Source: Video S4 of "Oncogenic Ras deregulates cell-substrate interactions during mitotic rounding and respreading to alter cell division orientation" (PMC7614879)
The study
The authors use MCF10A cells, a non-transformed human epithelial line, carrying HRas V12 fused to the estrogen receptor, so that adding 4-OH-tamoxifen (4-OHT) switches on oncogenic Ras signaling. They ask how this affects cells going through and leaving mitosis, in single cells, monolayers and 3D spheroids.

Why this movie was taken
It belongs to the spheroid experiments, in which small cell clusters grown on Matrigel were filmed live after adding ethanol (control) or 4-OHT. Videos S3 and S4 are cited together; from their order this one is probably the 4-OHT (Ras-on) spheroid, but no caption or label confirms it. Green should be tubulin-GFP (microtubules, including mitotic spindles) and red SiR-DNA (DNA). Single panel, spinning disc confocal, probably a single plane. Frames are 5 min apart; the printed clock runs from 0 to 300 min. It is not stated whether 0 is the time of drug addition. The scale bar is unlabeled (20 µm in the matching figure).

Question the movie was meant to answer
When cells in the spheroid divide, how are the divisions oriented relative to the line from spheroid center to edge, and what happens to the spheroid's outline over time?

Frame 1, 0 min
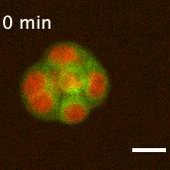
This spheroid is a small cluster of MCF10A epithelial cells held together by cell-cell adhesion and resting on Matrigel, whose basement-membrane proteins normally cue these cells to form a rounded, acinus-like ball. In such epithelia, cortical cues usually anchor astral microtubules to orient the spindle. A division along the surface keeps both daughters in the outer layer, whereas one along the center-to-edge line pushes a daughter inward or outward. Activated Ras is known to alter cortical contractility and mitotic rounding in these same cells (PMC7063569), so the experiment asks whether it changes division orientation and the cluster's outline. This is probably the Ras-on spheroid, but nothing in the frame confirms it.

At present the cells in this plane appear to be in interphase. Five nuclei with smooth outlines and diffuse SiR-DNA lie around the periphery, while tubulin-GFP fills the cytoplasm, densest on their inward sides, with no clear spindle or metaphase plate. A dimmer DNA signal overlaps bright tubulin near the center; it may be a cell lying partly out of the plane, and its cell-cycle stage cannot be judged. The cluster is compact, about 53 by 45 µm if the bar is 20 µm, and its gently lobed edge follows individual outer cells. No open lumen is evident.

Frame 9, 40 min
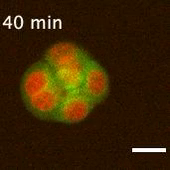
The spheroid's inner cells rearrange while most of the outer layer stays in interphase. The paired neighboring nuclei and the two other lateral nuclei keep smooth outlines and nearly the same places. The central cell is most likely in interphase too: from about 15 to 25 min its tubulin-GFP forms a rounded shell, brighter on two opposite sides, around a hazy DNA signal, as expected when cytoplasmic microtubules surround a nucleus lying partly out of the plane. Separated centrosomes early in mitosis could also give two bright sides, but the DNA stays diffuse and no bipolar spindle is resolved.

Meanwhile the outer nucleus nearest this cell steadily dims. From about 25 min the central DNA extends outward until it overlaps that nucleus by 40 min, while its inner border retreats about 3–4 µm from the center. The central nucleus may therefore be moving outward past a nucleus that is leaving the plane, and cells of mammary acini are known to move collectively (PMC4686989). A third nucleus rising between the two is also possible. No chromosome separation or furrow is visible, so this cannot be scored as a radial division. The cluster's overall outline is nearly unchanged, suggesting adhesion still holds it compact.

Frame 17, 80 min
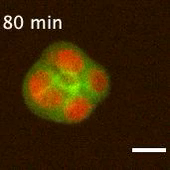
The spheroid keeps rearranging internally without dividing in this plane. The inner border of the DNA that began near the center keeps retreating outward, by a further 6 µm or so, and its tapered inner end draws in as the body sharpens from about 55 min into a smooth interphase oval in the outer layer. The nucleus formerly there is reduced to a faint haze beside it. This continuous shift, with no condensed plate or separating chromosomes, fits a nucleus moving from the center to the surface while another leaves the plane. Two overlapping nuclei, the inner one fading as the outer one comes into focus, would look similar.

No spindle forms in the center. Instead, tubulin-GFP brightens into patches around a darker central spot, strongest from 75 min. These are probably microtubules concentrated at the cells' inward ends, perhaps near centrosomes, as expected if the cells are polarizing toward the center; a central cell partly out of the plane is also possible, and the dark spot alone does not establish a lumen.

The lower nucleus of the lateral pair shifts slightly inward and dims. The outline stays compact, with one shallow cleft between neighboring outer cells flattening slightly.

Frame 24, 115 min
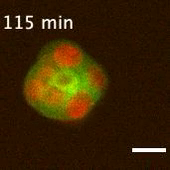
The spheroid is still rearranging in interphase, with no division in this plane. On the side with the paired nuclei, the upper DNA signal, already unevenly bright at 80 min, resolves by 105–110 min into a dimmer inner nucleus and an outer one. Both stay diffuse, with no metaphase plate, spindle or furrow between them, so they are most likely two nuclei that overlapped in depth and slid apart rather than new daughters; lobes of one nucleus remain possible until they separate more clearly.

Tubulin-GFP in the center closes from patches into a nearly continuous ring around a dim core holding faint DNA haze. This now favors a central cell whose microtubules surround a partly out-of-plane nucleus, over my earlier idea of several cells' inward ends, though a small lumen is not excluded.

The nucleus opposite the lower one moves about 3 µm outward and rounds up slightly, its faint neighbor now almost gone. The shallow cleft beside it flattens further, suggesting the outer cells remain cohesive.

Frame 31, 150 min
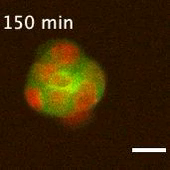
The spheroid's cells keep moving past one another in interphase, now with a hint of shared direction. The outer nucleus of the formerly overlapping pair slides about 4–5 µm along the surface, the lower nucleus moves about 7 µm the same way around the center, and the top nucleus drifts slightly in that sense. The lateral nucleus ahead of the lower one also drifts this way, about 3 µm, while fading until it is barely visible, so it is probably tilting out of the plane. Mammary acini are known to rotate (PMC4686989), so this may be partial, tilted rotation, though unequal steps also fit individual migration. The overlapping pair is now clearly two separate nuclei, not lobes of one.

The sliding outer nucleus becomes narrower and brighter, probably by entering focus and flattening against the edge; at roughly 9 µm wide, without a spindle, it is not a convincing metaphase plate.

DNA signal strengthens inside the central tubulin-GFP ring, supporting a cell's nucleus there rather than a lumen. Another DNA signal emerges beyond the lower tubulin edge, probably a low-tubulin-GFP cell entering the plane. It makes a new bulge, but no division is seen to produce it.

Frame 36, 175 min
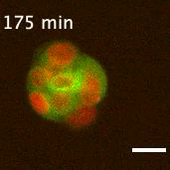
The spheroid is now turning more coherently, with no division in this plane. All the nuclei that can be followed around the periphery move the same way, including the outer nucleus along the surface (about 4 µm), the formerly lower nucleus (about 5 µm) and the low-tubulin-GFP cell in the bulge (about 4 µm). The central nucleus stays nearly in place. This favors collective rotation over the independent migration I left open, probably driven by cells crawling on matrix while adhesion couples neighbors; unequal steps still suggest slippage or a tilted axis.

The outer nucleus broadens into a smooth oval, supporting interphase rather than a plate. Tubulin-GFP closes more cleanly around the central DNA, as expected for cytoplasmic microtubules surrounding an interphase nucleus, with no bipolar spindle.

The bulging cell stands out more, and notches sharpen between it and its neighbor and beside the top cell. The outline therefore becomes more lobed as cells shift and enter the plane, without a division to explain it.

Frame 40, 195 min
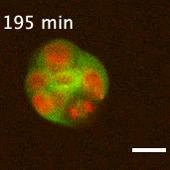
The low-tubulin-GFP cell in the bulge is probably entering mitosis, the first convincing candidate in this plane. Its DNA is broad and diffuse through 185 min, becomes uneven by 190 min, and by 195 min forms two compact, bright masses about 9 µm apart, with weak tubulin signal between them. Going from diffuse nucleus to anaphase in 5–10 min would be unusually fast, so the masses are more likely condensed prometaphase chromosomes ringing a young spindle and cut by the plane. Early anaphase or apoptotic fragmentation remains possible. The masses lie roughly along the surface, but a division axis cannot be scored until chromatids clearly separate.

This cell's DNA also draws inward, and the bulge flattens while the notch toward its lateral neighbor persists; mitotic rounding or movement out of the plane could explain this.

The other peripheral nuclei stay in interphase and mostly continue turning in the same direction by 2–3 µm, so the collective rotation continues. The nucleus inside the central tubulin-GFP ring keeps its place and brightness, whereas a dim nucleus between it and the lower edge, next to the mitotic cell, fades further, probably leaving the plane as cells tilt or are pushed aside.

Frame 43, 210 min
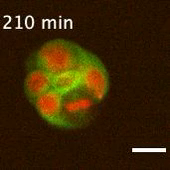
The low-tubulin-GFP cell has reached metaphase. Its two DNA masses come together by 200 min, join by 205 min, and form a straight plate about 15 µm long by 210 min. This rules out my early-anaphase alternative and makes apoptotic fragmentation very unlikely: the masses were chromosomes still congressing, probably pushed and pulled into alignment by spindle microtubules.

The plate lies within about 20° of the local surface, so the spindle, normally perpendicular to it, should point roughly center-to-edge. The surface-aligned masses at 195 min were therefore not separating daughters. Faint tubulin-GFP on both sides fits this axis, though no poles are resolved. The plate's angle changes by about 7–10° between 205 and 210 min, so orientation may still shift before anaphase.

The cell's territory looks rounder and the central tubulin-GFP curves around its inner side, consistent with mitotic rounding pressing on its neighbors. Most neighbors stay in interphase and shift little, but the dim nucleus beside the mitotic cell has left the plane by 205 min, and the surface nucleus next to it moves about 3 µm in the earlier direction of rotation, toward the vacated place.

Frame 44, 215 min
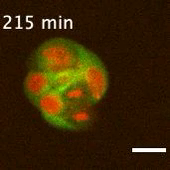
The low-tubulin-GFP cell enters anaphase, making this the first confirmed division in this plane, and its axis is close to radial. The single plate is replaced by two compact, parallel chromatid masses about 14 µm apart, one beside the central cell and the other near the spheroid's edge. Their axis lies within roughly 15° of the center-to-edge line and almost perpendicular to the 210 min plate, so the spindle kept its orientation into anaphase.

Separase cleavage of cohesin, triggered by APC/C, is known to release sister chromatids; shortening kinetochore fibers and spindle elongation probably then carried them apart within these 5 min. Weak tubulin-GFP between the masses is compatible with a central spindle, but no furrow is resolved.

The central tubulin-GFP ring flattens beside the inner chromatids, perhaps squeezed by the elongating cell. The cluster also lengthens by about 2–3 µm in these 5 min, mostly on the dividing cell's side, so anaphase elongation probably pushes the edge outward. This axis would stack the daughters inner and outer, although one division cannot show that Ras caused it.

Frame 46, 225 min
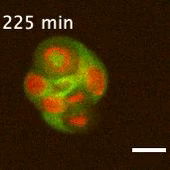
A second cell, the one at the top, appears to have entered mitosis. Its diffuse SiR-DNA opens around a small tubulin-GFP focus at 220 min, then forms a ring about 15 µm across around a larger tubulin-filled core by 225 min. This fits prometaphase: the nuclear envelope has probably broken down, and chromosomes encircle a young spindle viewed partly end-on. A microtubule-filled dent in an intact prophase nucleus is still possible. The notch beside this cell deepens, consistent with mitotic rounding. An end-on spindle would point out of the plane, so its division axis cannot yet be scored.

The first dividing cell is in late anaphase or telophase. Its chromatid masses stay compact and 13–14 µm apart, so most separation happened before 215 min. Their axis holds steady, still within roughly 15° of radial, while the pair shifts together about 3 µm outward. Faint tubulin-GFP persists between them, probably central-spindle microtubules, though no furrow is resolved. The outer edge extends slightly beyond the outer daughter, while the adjacent interphase nucleus flattens.

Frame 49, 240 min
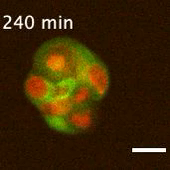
The top cell probably enters anaphase along an axis pointing largely out of the plane. Its chromosomes stay in a ring about 15 µm across around a tubulin-GFP core until 235 min. By 240 min a compact DNA disc about 10 µm across overlaps tubulin there, fitting one sister-chromatid set converging toward a spindle pole, with its partner above or below. My alternative of a dented prophase nucleus is now unlikely. A ring closing or tilting into a metaphase plate remains possible, since no second set is resolved. If the plane cuts near the equator, this axis would run along the surface, unlike the first division.

The first cell is in telophase: both daughters' DNA masses broaden, probably as chromatin decondenses and envelopes reform. The inner mass rotates and moves sideways, carrying the daughters' axis to about 35° from radial, though they remain stacked inner and outer. An outer-edge notch deepens near their midpoint, perhaps from cytokinesis, but a furrow cannot be separated from the existing boundary with a neighbor.

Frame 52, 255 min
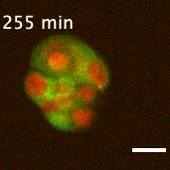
Both divisions now look like mitotic exit. The first cell's daughters probably rebuild interphase nuclei: their narrow chromatid masses widen steadily into rounder shapes about 9–11 µm across, as expected when chromatin decondenses within new envelopes. Weak tubulin-GFP between them could be a midbody or simply cytoplasm, so completed cytokinesis is not shown. The daughters stay about 14 µm apart, but the inner one shifts toward the notch at the surface, carrying their axis to about 50–55° from radial. A near-radial anaphase is therefore not producing a strictly inner–outer pair. In mouse epidermis, oblique divisions also reorient after anaphase onset (PMC6959978).

The top cell's DNA stays a compact disc for 15 min, broadening slightly as its overlapping tubulin fades. This favors an end-on chromatid set entering telophase over a tilting metaphase plate, though no partner is resolved.

The top lobe bulges outward slightly beside its notch. The lateral nuclei drift only slightly, but next to the dividing pair the flattened surface nucleus dims and shifts inward under brighter tubulin, while a smaller nucleus appears at the surface beside it. Cells thus still slip past one another or tilt through the plane, even though coherent rotation has slowed.

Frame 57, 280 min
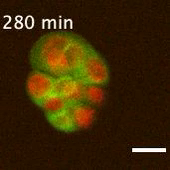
The first division's inner daughter is now inserting into the outer layer. Its nucleus moves about 4 µm, mostly outward, into the surface notch while its sister stays nearly still, about 15 µm away, and both are diffuse, as in early interphase. Their axis now lies about 65° from radial, so a near-radial anaphase has ended with daughters almost side by side along the surface. In some Drosophila epithelia, displaced daughters reintegrate through lateral adhesion (PMC4958339); that, neighbors' pushing or post-mitotic spreading on matrix could explain this move.

The top cell's chromatid disc keeps its shape until about 275 min, then loosens and dims. Two smooth, tubulin-poor ovals holding faint, diffuse DNA appear from about 260–265 min, a larger one outward of the disc and a smaller one beside it, with a thin tubulin-GFP line between them. They already look like interphase nuclei while the disc is still compact, so they are more likely neighbors entering the plane than its products; an early-decondensing sister is possible for one of them. The line is probably microtubules between these nuclei rather than a midbody, and the axis remains unscored.

The moving daughter partly fills the notch, but a narrow cleft separates it from its upper neighbor. With the top lobe swelling slightly, the outline remains lobed.

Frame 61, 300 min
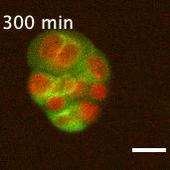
The first cell's daughters are now in an interphase-like state, while the fate of the top cell's chromosomes is unresolved. Its compact chromatid mass fades in place by about 295 min as the two smooth, tubulin-excluding nuclei next to it sharpen, about 12 µm apart. Neither nucleus grows out of the fading mass, so they are probably neighbors moving into the plane as that mass leaves it, although one could be its sister. The tubulin-GFP line between them brightens and flares at the surface, as expected for microtubules along a border between two cells; a shared cytoplasm is not excluded. Completed cytokinesis therefore remains unproven and the division axis unscored.

The first division's daughters settle along the surface, about 14 µm apart, their axis now roughly 70–80° from radial and both about 8 µm from the edge. The former inner daughter rounds up and fills more of the notch, narrowing the cleft above it, while its sister moves about 4 µm the same way. Reinsertion thus continues, and the outline stays lobed but cohesive. One scorable, near-radial anaphase cannot establish a Ras effect.

Near the bottom, a tubulin-GFP streak brightens beside a diffuse nucleus, probably bundled interphase microtubules rather than a spindle.

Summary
This MCF10A spheroid couples adhesion, matrix-based crawling and mitotic spindles, so its cells can move and divide while staying attached. Until about 115 min its cells rearrange in interphase. One DNA signal shifts steadily from the center toward the outer layer as another nucleus leaves the plane. From 150 to 195 min most peripheral nuclei shift the same way, suggesting tilted collective rotation, which later slows although nuclei still pass in and out of the plane.

A low-tubulin-GFP cell condenses its chromosomes by 195 min, aligns a metaphase plate at 210 min and reaches anaphase at 215 min. Its near-radial axis means the spindle, probably set by cortical cues, pointed from center to edge. The inner daughter then moves outward, and by 300 min the pair lies almost along the surface.

The top cell forms a chromosome ring at 225 min and a compact chromatid disc at 240 min, which fades in place by 295 min. Two smooth interphase nuclei seen there at 300 min had appeared while the disc was still compact, so they are probably not its products. Central tubulin-GFP mostly surrounds a nucleus rather than a clear lumen. Completed cytokinesis is not shown for either cell.

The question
The movie answers this partly. One division is scorable: the 210 min plate lies within about 20° of the local surface, and the 215 min chromatids separate within about 15° of the center-to-edge line. The daughters' axis turns to about 30–35° at 240 min and 70–80° at 300 min, so final positions would misreport anaphase orientation. The second division's axis, probably largely out of the plane, cannot be scored.

The outline changes from compact and gently lobed (about 53 by 45 µm) at 0 min to elongated and more notched (about 63 by 50 µm) at 300 min, without visible cell loss. Most lengthening starts with the 215 min anaphase. The companion spheroid movie, probably the control, stays rounder (about 58 by 55 µm near its end) and shows one clear anaphase along the surface. Neither movie is labeled and each is one spheroid, so together they fit a Ras effect but cannot establish it.

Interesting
1. The radially displaced daughter moves into the outer layer within about 85 min. In mouse epidermis, near-perpendicular anaphases usually keep their axis, whereas oblique ones reorient within an hour, toward the layer when the displaced daughter keeps basal contact (PMC6959978). This pair turns through more than 55°, so reintegration or retained matrix contact could be buffering a misoriented division. I am confident of the movement in this plane, not of its cause. Track daughters in 3D with a membrane marker, with and without 4-OHT, and perturb E-cadherin or myosin.

2. Shared nuclear movement slows around the two mitoses, although the surface nucleus beside the first dividing cell keeps moving. Rounded cells might weaken the traction or coupling that drives rotation, but tilt or coincidence is equally plausible; confidence is low. Track every nucleus in 3D across many spheroids, and compare rotation with and without a mitotic arrest or division block.

3. Three DNA bodies share the top lobe from about 265 to 285 min: the compact disc and two smooth, tubulin-excluding nuclei. An ordinary two-way division yields only two, so at least one nucleus is probably a neighbor entering the plane. A multipolar division, or a sister that decondensed early, is less likely. I am confident that the bodies coexist, but not of their origin. Z-stacks with membrane and midbody markers, plus DNA quantification, would separate these.

